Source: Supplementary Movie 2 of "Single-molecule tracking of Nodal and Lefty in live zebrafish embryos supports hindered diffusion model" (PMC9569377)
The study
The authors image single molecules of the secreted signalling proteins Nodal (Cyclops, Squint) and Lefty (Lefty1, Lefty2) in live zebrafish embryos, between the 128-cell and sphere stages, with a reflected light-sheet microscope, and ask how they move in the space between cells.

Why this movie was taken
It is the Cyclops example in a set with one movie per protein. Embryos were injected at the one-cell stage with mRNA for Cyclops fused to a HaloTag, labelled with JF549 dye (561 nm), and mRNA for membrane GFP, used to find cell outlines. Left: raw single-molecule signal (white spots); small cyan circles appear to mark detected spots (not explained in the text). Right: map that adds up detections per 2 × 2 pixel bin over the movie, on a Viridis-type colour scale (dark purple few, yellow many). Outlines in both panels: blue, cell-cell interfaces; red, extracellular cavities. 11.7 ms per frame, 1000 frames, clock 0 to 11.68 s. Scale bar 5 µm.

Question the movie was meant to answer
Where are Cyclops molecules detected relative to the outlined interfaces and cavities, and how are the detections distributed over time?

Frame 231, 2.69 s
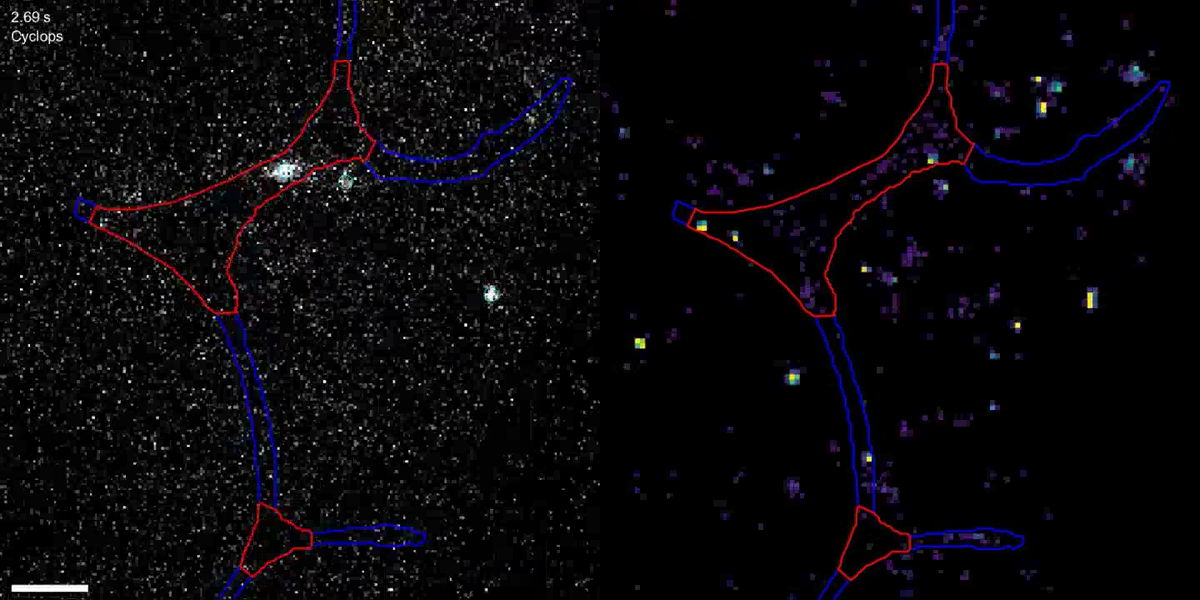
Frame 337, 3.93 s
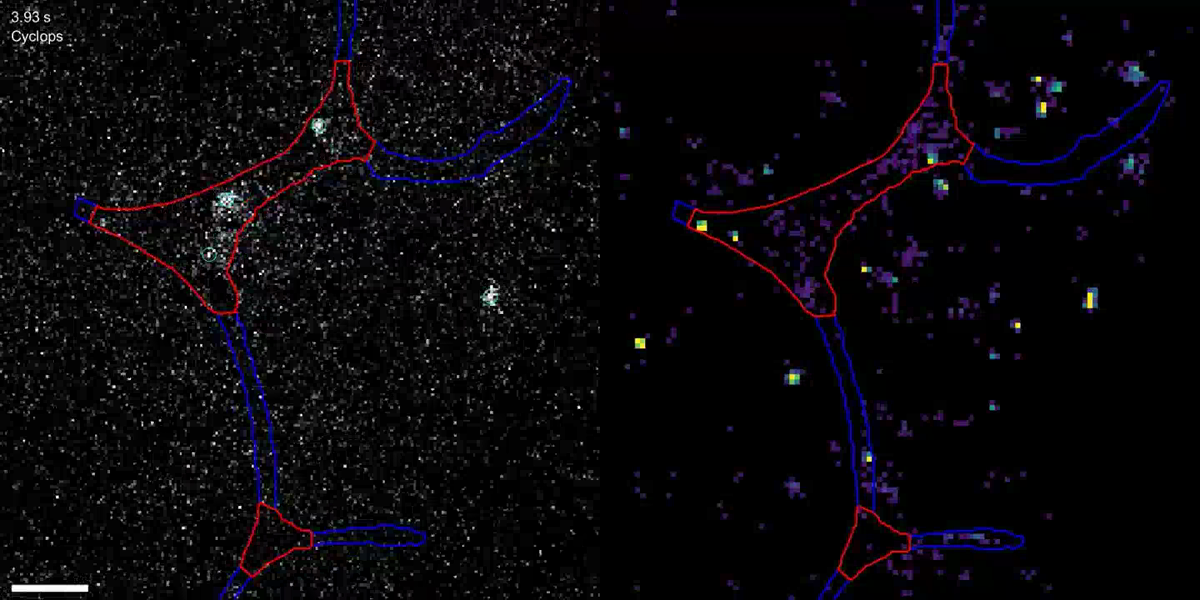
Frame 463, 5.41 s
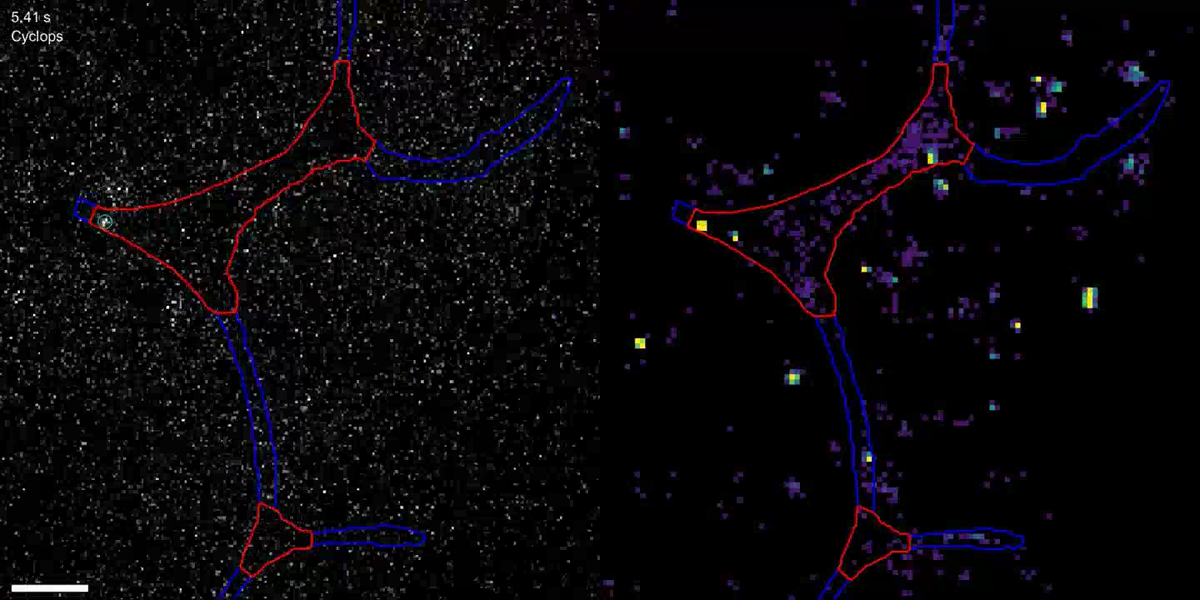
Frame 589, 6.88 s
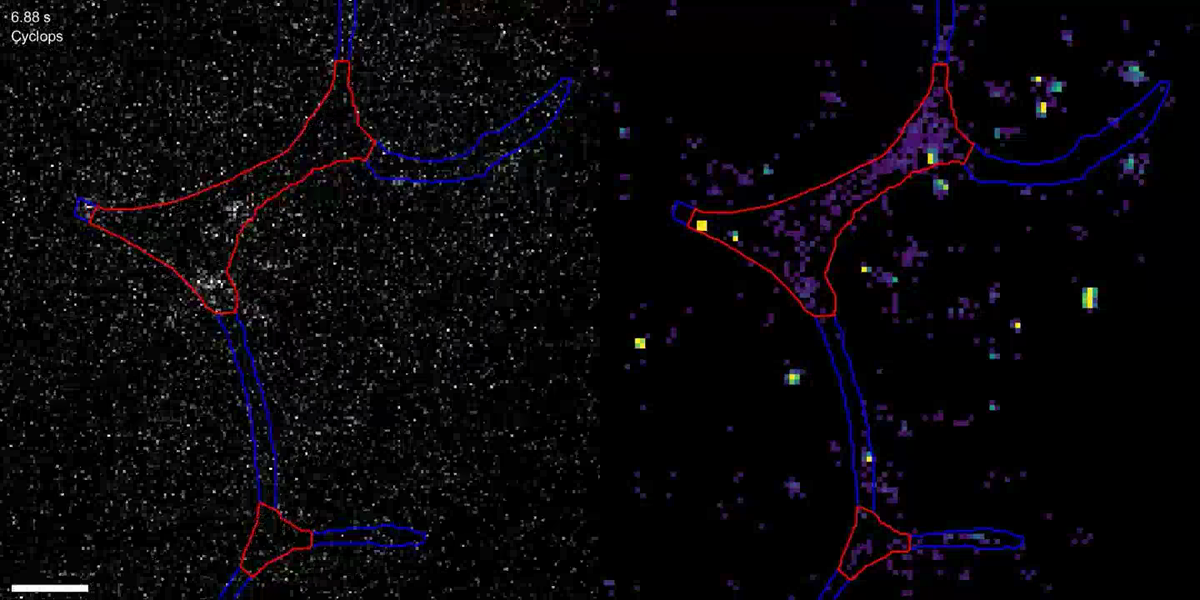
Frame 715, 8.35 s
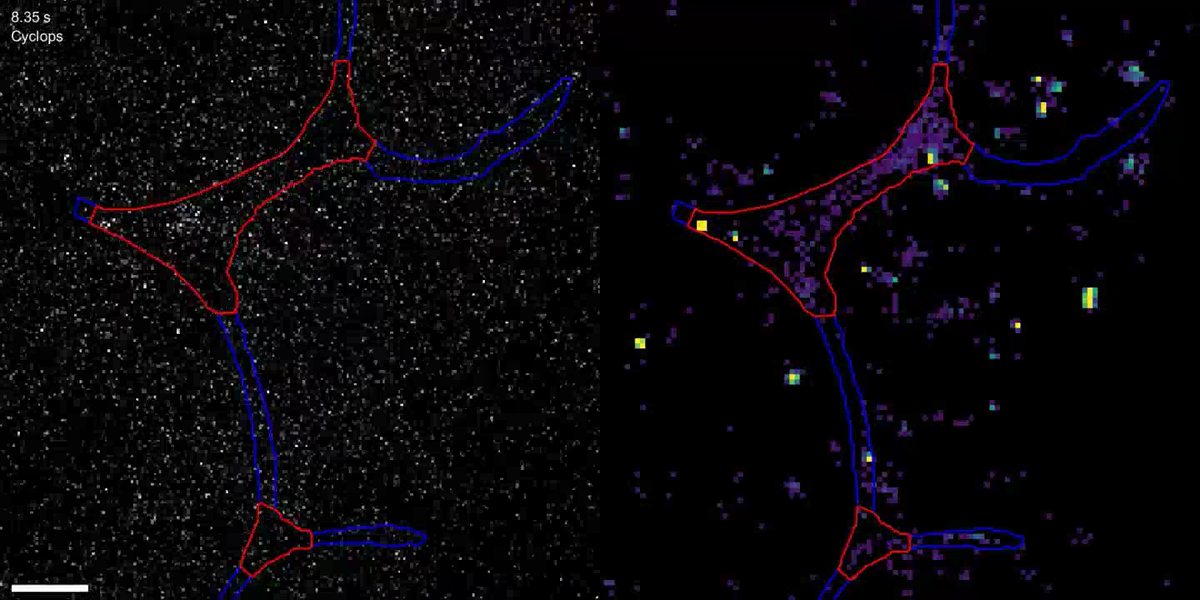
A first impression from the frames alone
Some mobile Cyclops signals look brighter and larger than the held molecule at the narrow corner. Seen: at 2.69, 4.00, 5.99 and 7.68 s broad, bright signals appear in the cavities, while the fixed corner molecule is a small dim point in the same period. A moving molecule spreads its photons during an exposure and should look dimmer per pixel than a fixed one in equal focus and illumination. Inference: some mobile Cyclops may travel as several labelled molecules together, for example dimers with two dyes, oligomers, matrix-bound clusters, extracellular vesicles or cell fragments. Established: mature TGF-beta family ligands are dimers, so two dyes per ligand is expected if both subunits are labelled, but not large clusters. The corner molecule could simply be off focus, and the long-interface molecule was itself bright.

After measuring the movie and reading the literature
Bright moving Cyclops spots: copy number unresolved
Seven moving Cyclops signals do look bigger and brighter than the spot held in the cavity corner, but that spot is dim, 352 of 373 moving cavity detections give no more light than one and a half copies of a well-focused dye, and a similar bright minority appears in the one Lefty2 movie, so clusters are neither shown nor excluded.

Tagged Cyclops molecules wander through fluid-filled cavities of the early zebrafish embryo or sit still. The reader saw moving signals that looked larger and brighter than one held at the cavity corner, and asked whether Cyclops moves in groups. The deciding tests, raw photon counts, defocus controls, two-colour labelling and a secreted-HaloTag movie, are not available, so copy number stays open.

The contrast is real. All seven measured events outshine the corner, which reads about 11,000, by 3- to 5.5-fold. But the corner is dim and fades without a clear step. A spot held inside a neighbouring cell reads 27,000 and vanishes in one step, as a single dye should. Against it, three of seven events exceed 1.5 dyes and one exceeds two. Of all 373 moving cavity detections, 352 stay at or below 1.5 dyes; the median, 17,600, is below one.

This calibration rests on one spot, and some results count against it. Held cell spots in the Squint and Lefty movies have medians of 12,300-15,000, and one-step losses vary from about 15,000 to 35,000. With a lower unit the named events would be two to four dyes. Defocus could also hide second dyes.

Width is plausibly ordinary. Smearing the held dye at the paper's diffusion rates gave 6.4-7.5 px against 6.5 observed, but the template was too wide; a hand correction gives about 4.9-6.3. Defocus probably adds to it, since the sheet is thicker than the focal depth. That is inference.

A bright minority remains: 21 of 373 detections. Frames 367 and 377 reach about 2.5-3 dyes. A similar tail appears in Lefty2, 30 of 759, and a smaller one in Squint, 12 of 462, but only 1 of 344 in Lefty1. Lefty2 is regarded as a monomer (established knowledge), so the tail is no signature of Nodal pairing; the Lefty1 result speaks the other way. Overlap is visible at frame 231 and fits Lefty2 crowding, but crowding matters little in Cyclops and not in Squint. Bright events are not grouped in time (p=0.32), a weak test.

In Figs 2-4 and the text read, the source paper reports neither brightness nor stoichiometry; Figs 1, 5 and 6 were not opened. The nearest opened paper shows Vg1-Nodal heterodimers and dose-dependent puncta in bulk images.

I conclude that the brightness comparison misleads because its reference is dim. Pairs or small groups are neither shown nor excluded; large Cyclops clusters look unlikely in this one movie.

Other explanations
These can coexist and do not sum to 1; none was decided.
1. Two labelled Cyclops subunits for part of the tail: 0.3. FOR: 21/373 above 1.5 dyes; 3 of 7 named events near two dyes; Nodals function as dimers; Lefty1 tail nearly absent. AGAINST: Lefty2, regarded as monomeric (established knowledge, not tested), has 30/759; Vg1-Nodal heterodimers would often carry one tag (inference).
2. Chance overlap for part of the tail: 0.35. FOR: frame 231 is elongated and followed by separate spots of about 27,000 and 21,000; 377 is followed by three faint spots of 17,000-19,000; Lefty2 bright fraction rises with crowding, 1.8% to 7.0%. AGAINST: weak in Cyclops (4.2% vs 5.9%), reversed in Squint (2.2% vs 1.5%), and 2 of 21 bright Cyclops events have no neighbour. I viewed about half of the 21, and only 231 looks clearly like overlap; three spots after 377 could also be one object smeared.
3. Uneven illumination or focus making one-dye brightness vary: 0.5 as a contributor. FOR: one-step levels about 15,000-35,000. AGAINST: no local calibration inside the cavity.
4. Cyclops-specific large clusters, vesicles or fragments: 0.06. AGAINST: no reading far above 3 units of the focused dye at r14; bright events are not grouped in time beyond chance (6 pairs vs 4.7, p=0.32). That test is weak (21 events, every second frame).
5. Per-frame rescaling or saturation: low. The held dye is steady over about 220 kept frames; saturation about 1%.

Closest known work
Nearest opened besides the source: PMC5745085 (passages): Vg1-Nodal heterodimers, and extracellular Vg1-sfGFP puncta that enlarge with cyclops mRNA dose. Same ligand family and embryo; different in that it is bulk GFP imaging, with no brightness of single moving spots. PMC4887204 (word search only): states that Nodals function as dimers; no hit for brightness, oligomer or aggregation. PMC9569377 (source, opened): same movie, diffusion and binding only. Abstracts seen, not opened: PMC10050076 (Pix2D, uses motion blur of diffusing single molecules to read D) and PMC4643199 (chance colocalization versus true dimers, receptors). Left as new: only an uncalibrated bright minority, with no established cause.

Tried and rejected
Corner called an abnormal outlier: narrowed, because held spots in the other movies are often as dim. Blur alone as the cause of width: narrowed, because the simulated template was too wide. Crowding as the cause in Cyclops: weak. One bright particle persisting over time: not supported, p=0.32. First four-movie run printed nothing and was rerun. Vesicle and blur searches found no report of mobile Nodal clusters in this tissue. No calls remain for further tests.

